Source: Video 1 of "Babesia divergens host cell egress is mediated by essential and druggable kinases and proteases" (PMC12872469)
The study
The authors use live microscopy, gene expression, inhibitors and gene knockdown to study how B. divergens, a single-celled tick-borne parasite, leaves its host red blood cell (egress) and enters a new one (invasion). Parasites are grown in purified human red blood cells.

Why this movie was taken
Egress in culture is not synchronised, so the authors add 8-Br-cGMP, a cell-permeable form of cGMP that activates the parasite kinase PKG, to induce it while filming. The caption names no mutation or other drug, so these are presumably unmodified parasites. The methods give 500 µM 8-Br-cGMP, 37 °C, a 60× oil lens and 4 frames per second. One greyscale transmitted-light panel; no fluorescent marker is apparent. The printed clock runs from 0 to 30 s over 121 frames. No scale bar is visible in the frames supplied.

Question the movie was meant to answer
After 8-Br-cGMP is added, how do the parasites move, how do the shapes of the red blood cells change, if at all, and how quickly does anything happen?

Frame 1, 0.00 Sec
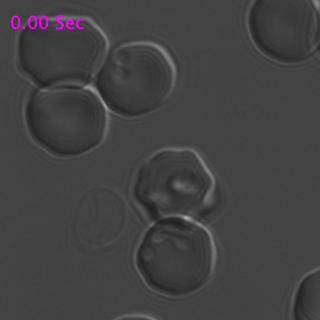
Babesia divergens lives inside human red blood cells, which have no nucleus and cannot make new proteins, so shape depends on the membrane, its spectrin skeleton and cell volume. The parasite divides into merozoites that must break out and enter fresh cells. In Babesia generally, the vacuole formed at invasion is soon lost, so the host membrane and skeleton are the main barriers to exit. In related parasites, cGMP activates PKG, which raises calcium, triggers secretion from micronemes and switches on actin-myosin gliding. Adding 8-Br-cGMP tests whether forcing that switch makes parasites move and leave, and whether the host cell deforms first.

At clock zero, at least one cell is clearly infected: the lower cell of the central pair holds elongated, pale bodies and a rounder one near its contact with its neighbour, probably several parasites, while its outline stays smooth and its haemoglobin-rich interior dark, so it is still sealed. The right-hand cell of the trio holds small structures at its edge that may be another parasite. The upper cell of the pair is already angular and dimpled, from parasites, contact or crenation. The faint ring beside the pair is probably a ghost, a red cell that has lost its haemoglobin. One still frame cannot show motility, and clock zero may not be the moment of drug addition.

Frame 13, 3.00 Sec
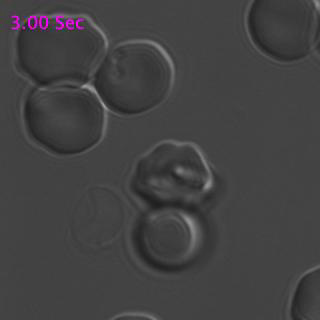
The infected lower cell of the pair folds inward and then rounds up within half a second, the first clear shape response here. Its parasites barely shift until about 2 s, then fade from view. At 2.75 s the cell narrows and its membrane is drawn into a sharp notch beside the rounder parasite; by 3 s it is a smaller circle with a thick, dark rim. In earlier films of B. divergens, parasites touching the host membrane from inside pulled it inward, in under a second, just before leaving (PMC6148197), so the notch is probably parasite traction. The rounding fits a flattened cell becoming more spherical, although it may also have lifted or tipped, blurring its edge. The trio and ghost keep their shape and sharpness, so neither refocusing nor a general drug effect on red cells explains this.

Rounding requires more volume or less membrane and skeletal restraint. Parasite secretions making the host membrane leaky, or loosening its spectrin anchorage, are plausible. In the same study's cytochalasin D movie, a host crenates, rounds and pales around parasites that stay put, so rounding probably does not need actin-driven pulling. Strong rim contrast suggests that most haemoglobin is still inside here, and no parasite is seen outside, so this is not yet egress.

The upper cell buckles simultaneously, its folds deepening. Its rounding neighbour may be pulling on it through their contact, or its own parasites may be active.

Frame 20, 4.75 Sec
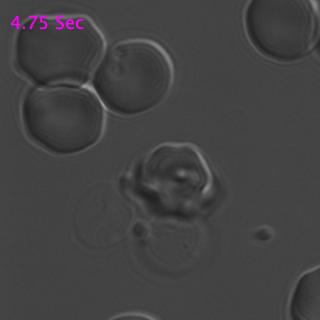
The parasites now break out, within about a second of the host cell rounding. By 3.25 s they reappear as dark bodies at opposite edges of the rounded cell; by 3.5 s three bulge from its outline. They sat along one side before rounding, so one has probably crossed to the far side; B. divergens siblings are known to leave from opposite sides (PMC6148197). The host's optical contrast falls from 3 to 4 s and then levels off, leaving a pale ghost. Haemoglobin therefore starts leaving before the first merozoites come free at about 4.25 s. The exit points may leak, but in the same study's cytochalasin D movie a host loses haemoglobin and admits an external dye while its parasites remain inside. General membrane permeabilisation could therefore account for much of the loss here.

One merozoite draws the host membrane into a point, then detaches, and the ghost relaxes. That suggests it pushes or pulls its way through rather than being released by bursting. It keeps travelling for more than half a red-cell diameter by 4.75 s, so recoil alone is unlikely; active motility fits better. A second moves onto the upper cell's flank, perhaps gliding, while a third stays at the ghost's edge.

The upper cell stays buckled and dark after its neighbour's collapse, weakening the idea that the neighbour's rounding alone was deforming it.

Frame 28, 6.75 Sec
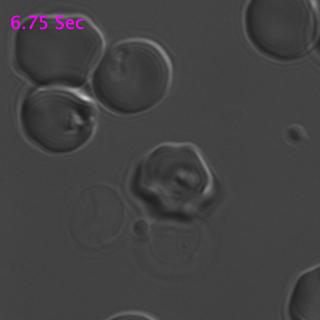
A merozoite now reaches a new red cell and grips it hard enough to deform it. The parasite on the upper cell's flank leaves by 5 s and touches the trio's lower cell at 5.75 s. It appears over that cell's margin at 6 s, then near its right-hand neighbour by 6.5 s. There the host dimples and folds, its edge pulls inward, and its contacts with both neighbours loosen. Deep folding of this kind is known when B. divergens attacks a red cell (PMC6148197). Adhesins coupled to the parasite's actin-myosin motor probably pull on the membrane, as in malaria merozoites. Entry is not yet shown: the parasite may still be outside.

The older ghost briefly stretches toward the departing merozoite and rounds up once it has gone, suggesting a sticky tether and real traction.

The free merozoite covers about 1.7 red-cell diameters in two seconds, roughly 6–7 µm/s if cells are 7–8 µm wide, faster than the average of about 3 µm/s reported for this species (PMC6148197). It curves smoothly while neighbouring cells barely move, strengthening the case for active motility over drift. The third stays at its ghost.

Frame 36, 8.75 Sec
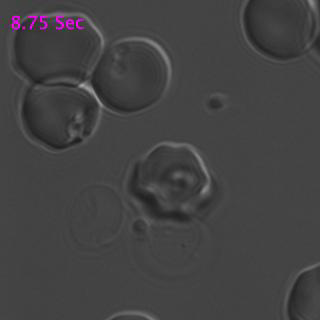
The attached merozoite works its way along its target, and the red cell's deformation travels with it. Between 7 and 7.5 s the puckered zone shifts about a quarter of a cell diameter along the free margin, away from the right-hand neighbour. The membrane it leaves springs back out and restores contact with both neighbours, so the dent is elastic and reversible. The spectrin skeleton there has probably been strained rather than dismantled. From 8 s the parasite stays nearly in place, and the pucker becomes a narrow, pinched trough ending in a marginal notch. It may be reorienting for entry, but entry is not shown, and continued gliding would also fit.

The free merozoite curves back toward the cells, covering about 1.2 diameters at roughly 4–5 µm/s and slowing near the end. It touches no red cell, so it may be gliding on the glass.

The third merozoite stays at its ghost. The trio's right-hand cell, possibly infected, keeps its shape, so any parasite there is responding later or not at all.

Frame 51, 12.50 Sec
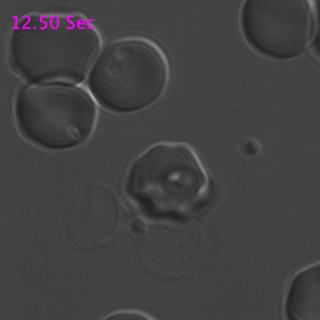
The merozoite now appears to enter its target red cell, so the pinching seen earlier was probably the start of entry rather than continued gliding. By 9.5 s the trough has shrunk toward the marginal notch. At 10 s a small rounded body sits just inside the notch, and by 10.5 s the notch has closed over a compact, pale body that then stays put. It is pale like the parasites inside haemoglobin earlier, whereas free merozoites look dark. A parasite lying against the surface is not fully excluded. Contact to apparent entry takes under 5 s.

In related parasites, actin-myosin pulls the merozoite through a tight junction while the host membrane folds around it and seals. A similar process would explain why this host stays dark and springs back smooth, without the haemoglobin loss seen at egress.

The free merozoite, having found no cell, veers away and slows to roughly 1.5 µm/s. The third remains at its ghost.

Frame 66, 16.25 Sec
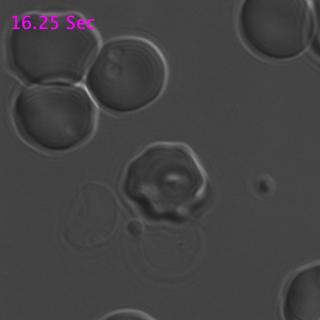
The newly infected red cell keeps its smooth outline and haemoglobin while the parasite settles out of view. The compact body near the old notch loses contrast from 13 s and is only a faint trace by 16.25 s. The right-hand neighbour's parasites stay distinct, so a general focus change is unlikely. The merozoite has probably moved deeper or changed shape, perhaps rounding or flattening as its invasion machinery disengages. No dark body leaves the cell, which favours internalisation, but a parasite slipping above or below the cell is not ruled out.

The free merozoite slows further, to about 1 µm/s, yet keeps a mostly steady direction. Residual motility is plausible, though weak local flow could now contribute.

The right-hand cell now shows two rounded bodies more clearly, supporting infection, but neither they nor the buckled upper cell's contents break out. Egress therefore remains asynchronous despite the shared stimulus, perhaps because these parasites are less mature. The third merozoite stays at its ghost.

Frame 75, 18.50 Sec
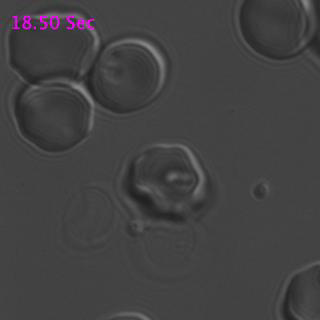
The newly infected red cell begins to lose its smooth outline, about seven seconds after the merozoite appeared to enter. Its free margin flattens into facets by about 17.75 s and shows a shallow bump at 18 s. This starts just before focus shifts across the field, so it is probably a real shape change. The host keeps its haemoglobin, and a faint pale spot persists near the entry site. Early crenation is possible. In P. falciparum, cells crenate on average 31–38 s after entry is complete, a response tied to rhoptry discharge (PMC4344246), so this would be earlier and much milder. Slow relaxation of membrane strained by entry could also explain it.

No second host shows the rounding that preceded the first egress. The trio's right-hand infected cell gains a thicker rim at 18.25–18.5 s, but a separate cell with no visible parasite does so at the same moment, so this is focus. Its free outline was already nearly circular, and its parasites shift only slightly inside dark haemoglobin.

In the buckled upper cell, the pale central body lengthens from about 17.75 s. It also became two-lobed around 11–12 s, when focus was steady, so parasites are probably moving inside a host that stays sealed.

The free merozoite has almost stopped, at roughly 0.3 µm/s; whether it has paused or is spent cannot be told. The third stays at its ghost.

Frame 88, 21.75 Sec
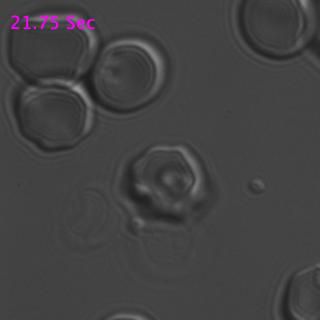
The shared stimulus does not produce a second egress here. The trio's right-hand infected cell stays dark and sealed for more than three further seconds, and its parasites barely shift, whereas the first host was breached within about a second of rounding. Its rim thickens again at 21.75 s together with the other cells', so that is focus rather than swelling. Its parasites may be less mature, or slower to respond.

Inside the buckled upper cell, the pale elongated body shortens and curls into a compact form by about 20.75 s. This precedes the focus shift near 21.75 s, so a parasite probably turned or bent inside its sealed host. Movement alone evidently does not open the cell, which fits a separate need to weaken the membrane and skeleton.

The newly infected cell keeps its haemoglobin, and its free margin stays faceted, with a shallow indentation still visible at 20–21 s while focus is fairly steady. The deformation therefore outlasts entry by about ten seconds, as mild crenation would. The free merozoite has essentially stalled, and the third remains at its ghost.

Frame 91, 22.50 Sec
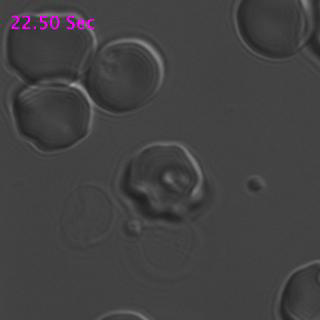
No new egress or invasion step occurs, but sharper focus at 22.5 s helps separate real shape changes from optical ones. The trio's right-hand infected cell is still dark, with its parasites in place, and its rim thins along with those of the other cells. It has therefore neither swollen nor lost contact with its neighbours to any clear extent, and shows no sign of preparing for egress.

The newly infected cell, by contrast, keeps its shallow bumps along the free margin in the sharper view, so mild deformation after entry is more credible. In malaria, crenation after invasion has been linked to calcium or ion entry; whether that happens here is unknown.

The buckled upper cell stays sealed. Its central parasite looks slightly longer from 22.25 s, possibly uncurling, though focus contributes. Both ghosts show continuous outlines, so haemoglobin loss did not require the membrane to fragment. The free merozoite remains stalled, and the third stays beside its ghost.

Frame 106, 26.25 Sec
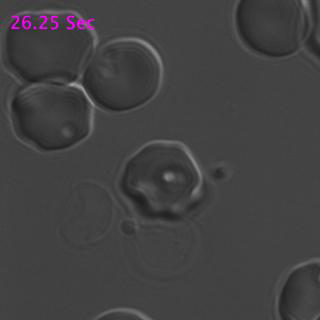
The free merozoite starts moving again after a pause of about five seconds. It is almost still until about 23.5 s, then travels at roughly 2 µm/s until 24.5 s and turns sharply toward the buckled upper cell. It continues at about 1.3 µm/s to within about 1 µm of that cell. Neighbouring cells barely shift, so renewed gliding fits better than drift. Pausing and restarting suggests its actin-myosin motor or its adhesion is switched intermittently, as in B. bovis merozoites, which also glide with pauses (PMC3323635); the turn alone does not show that it senses the cell.

In the newly infected cell, the faint spot that stayed near the entry site sharpens into a pale rounded body by 25 s, inside the outline. It is probably the merozoite that entered, back in view, which strengthens internalisation. The host keeps its haemoglobin, and its marginal bumps soften, so the deformation may be relaxing, though focus contributes.

The upper cell's central parasite becomes more compact, weakening the uncurling idea. No further cell is breached, and the third merozoite remains at its ghost.

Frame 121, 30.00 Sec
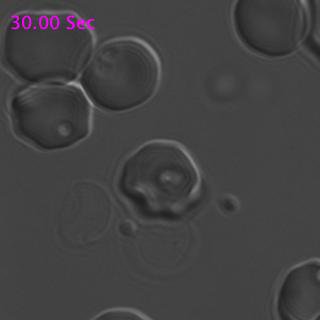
The free merozoite keeps moving but passes the buckled upper cell without gripping it. It runs along that cell's flank and then edges away at roughly 0.9 µm/s, and the nearby membrane does not dent as the invaded cell's did. Being close is evidently not enough; firm attachment probably needs direct contact or suitable orientation.

Two blurred bodies cross rapidly above the focal plane near the end, in a straight line at roughly 14 µm/s and at fixed spacing. A similar pair crossed in the same direction at 11.5–13.25 s, so both pairs are probably carried by a current rather than gliding. The free merozoite's path runs across that current and slightly against it, so slow gliding explains its motion better than flow does, though flow near the glass may differ.

The newly infected cell retains its haemoglobin around a stationary pale body, further supporting entry. The upper cell's central parasite broadens and sometimes looks two-lobed, so it may be changing shape, or two bodies may overlap. The third merozoite stays at its ghost.

By 30 s, only one host has ruptured, its first merozoites free about 1.5 s after its membrane first notched, so 8-Br-cGMP did not synchronise all infected cells here.

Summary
Babesia divergens merozoites must breach the host red cell's membrane and spectrin skeleton, move, then enter a new cell. In related parasites, cGMP drives this through PKG, calcium, microneme secretion and actin-myosin motility. Here one infected cell's membrane was drawn into a notch beside a parasite at 2.75 s, and the cell rounded by 3 s. Its haemoglobin contrast then collapsed by 4 s as its parasites bulged out, leaving a continuous ghost. One merozoite reached a neighbouring red cell at 5.75 s, dented and puckered it, and appeared to enter by 10.5 s. That host kept its haemoglobin and sprang back, developed mild facets and bumps from about 18 s, and showed a distinct pale body inside from 25 s. A second merozoite moved at about 6–7 µm/s, slowed almost to a halt by 18.5–23 s, restarted at about 23.5 s, and passed the buckled cell without gripping it. A third stayed at its ghost. The other probably infected cells, the trio's right-hand cell and the buckled cell, stayed sealed through 30 s; the right-hand cell's thicker rim at 18.5 s was a focus effect shared by a cell with no visible parasite.

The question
The movie answers this partly. The parasites barely shift for the first two seconds, then probably pull the host membrane inward (2.75 s). They push or pull out within about a second of host rounding (3–4.25 s), and afterwards glide, pause or stay put (4.75–30 s). The egressing host notches, rounds up, is drawn into a point by an exiting merozoite, then becomes a pale ghost. The invaded host dents, puckers and recovers (6–10.5 s), and later has mild bumps (from about 18 s). Contact to apparent entry took under 5 s, fast beside the 34 s average for internalisation alone in earlier B. divergens films (PMC6148197). Timing relative to the drug stays unclear: clock zero may not be drug addition, no untreated control is shown, and only one cell ruptures. The movie therefore cannot prove that 8-Br-cGMP caused this egress.

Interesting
1. The host notches and rounds before most haemoglobin is lost, and the loss starts before any merozoite is free (2.75–4.25 s). In the study's cytochalasin D movie a host also rounds and pales while its parasites stay inside. Parasite secretions may therefore permeabilise or weaken the host without help from actin, while motility is needed to get out. I am fairly sure of the order but unsure of the mechanism. Calcium and membrane dyes, external fluorescent dextrans of several sizes, and PKG inhibitors could separate weakening, leakage and exit.

2. Merozoites from one host have different fates: one invades, one stops and restarts, one remains behind. Motor activity, adhesion or maturity may differ. The difference is clear. The late slow movement runs across the current that carries out-of-focus bodies overhead, which favours gliding, but flow near the glass was not measured. Tracking many sibling groups with calcium reporters, alongside inert beads, would test this.

3. The invaded cell becomes faceted about seven seconds after apparent entry, and its outline is still angular at 30 s beside the internal body. Entry may alter host ion balance or its skeleton, as proposed for crenation in malaria, where it usually starts later, 31–38 s after entry on average (PMC4344246). I have moderate confidence that the shape change is real, because it began before focus shifted, but low confidence in its cause. Longer three-dimensional imaging of isolated cells with host calcium dyes, with and without external calcium, would help.

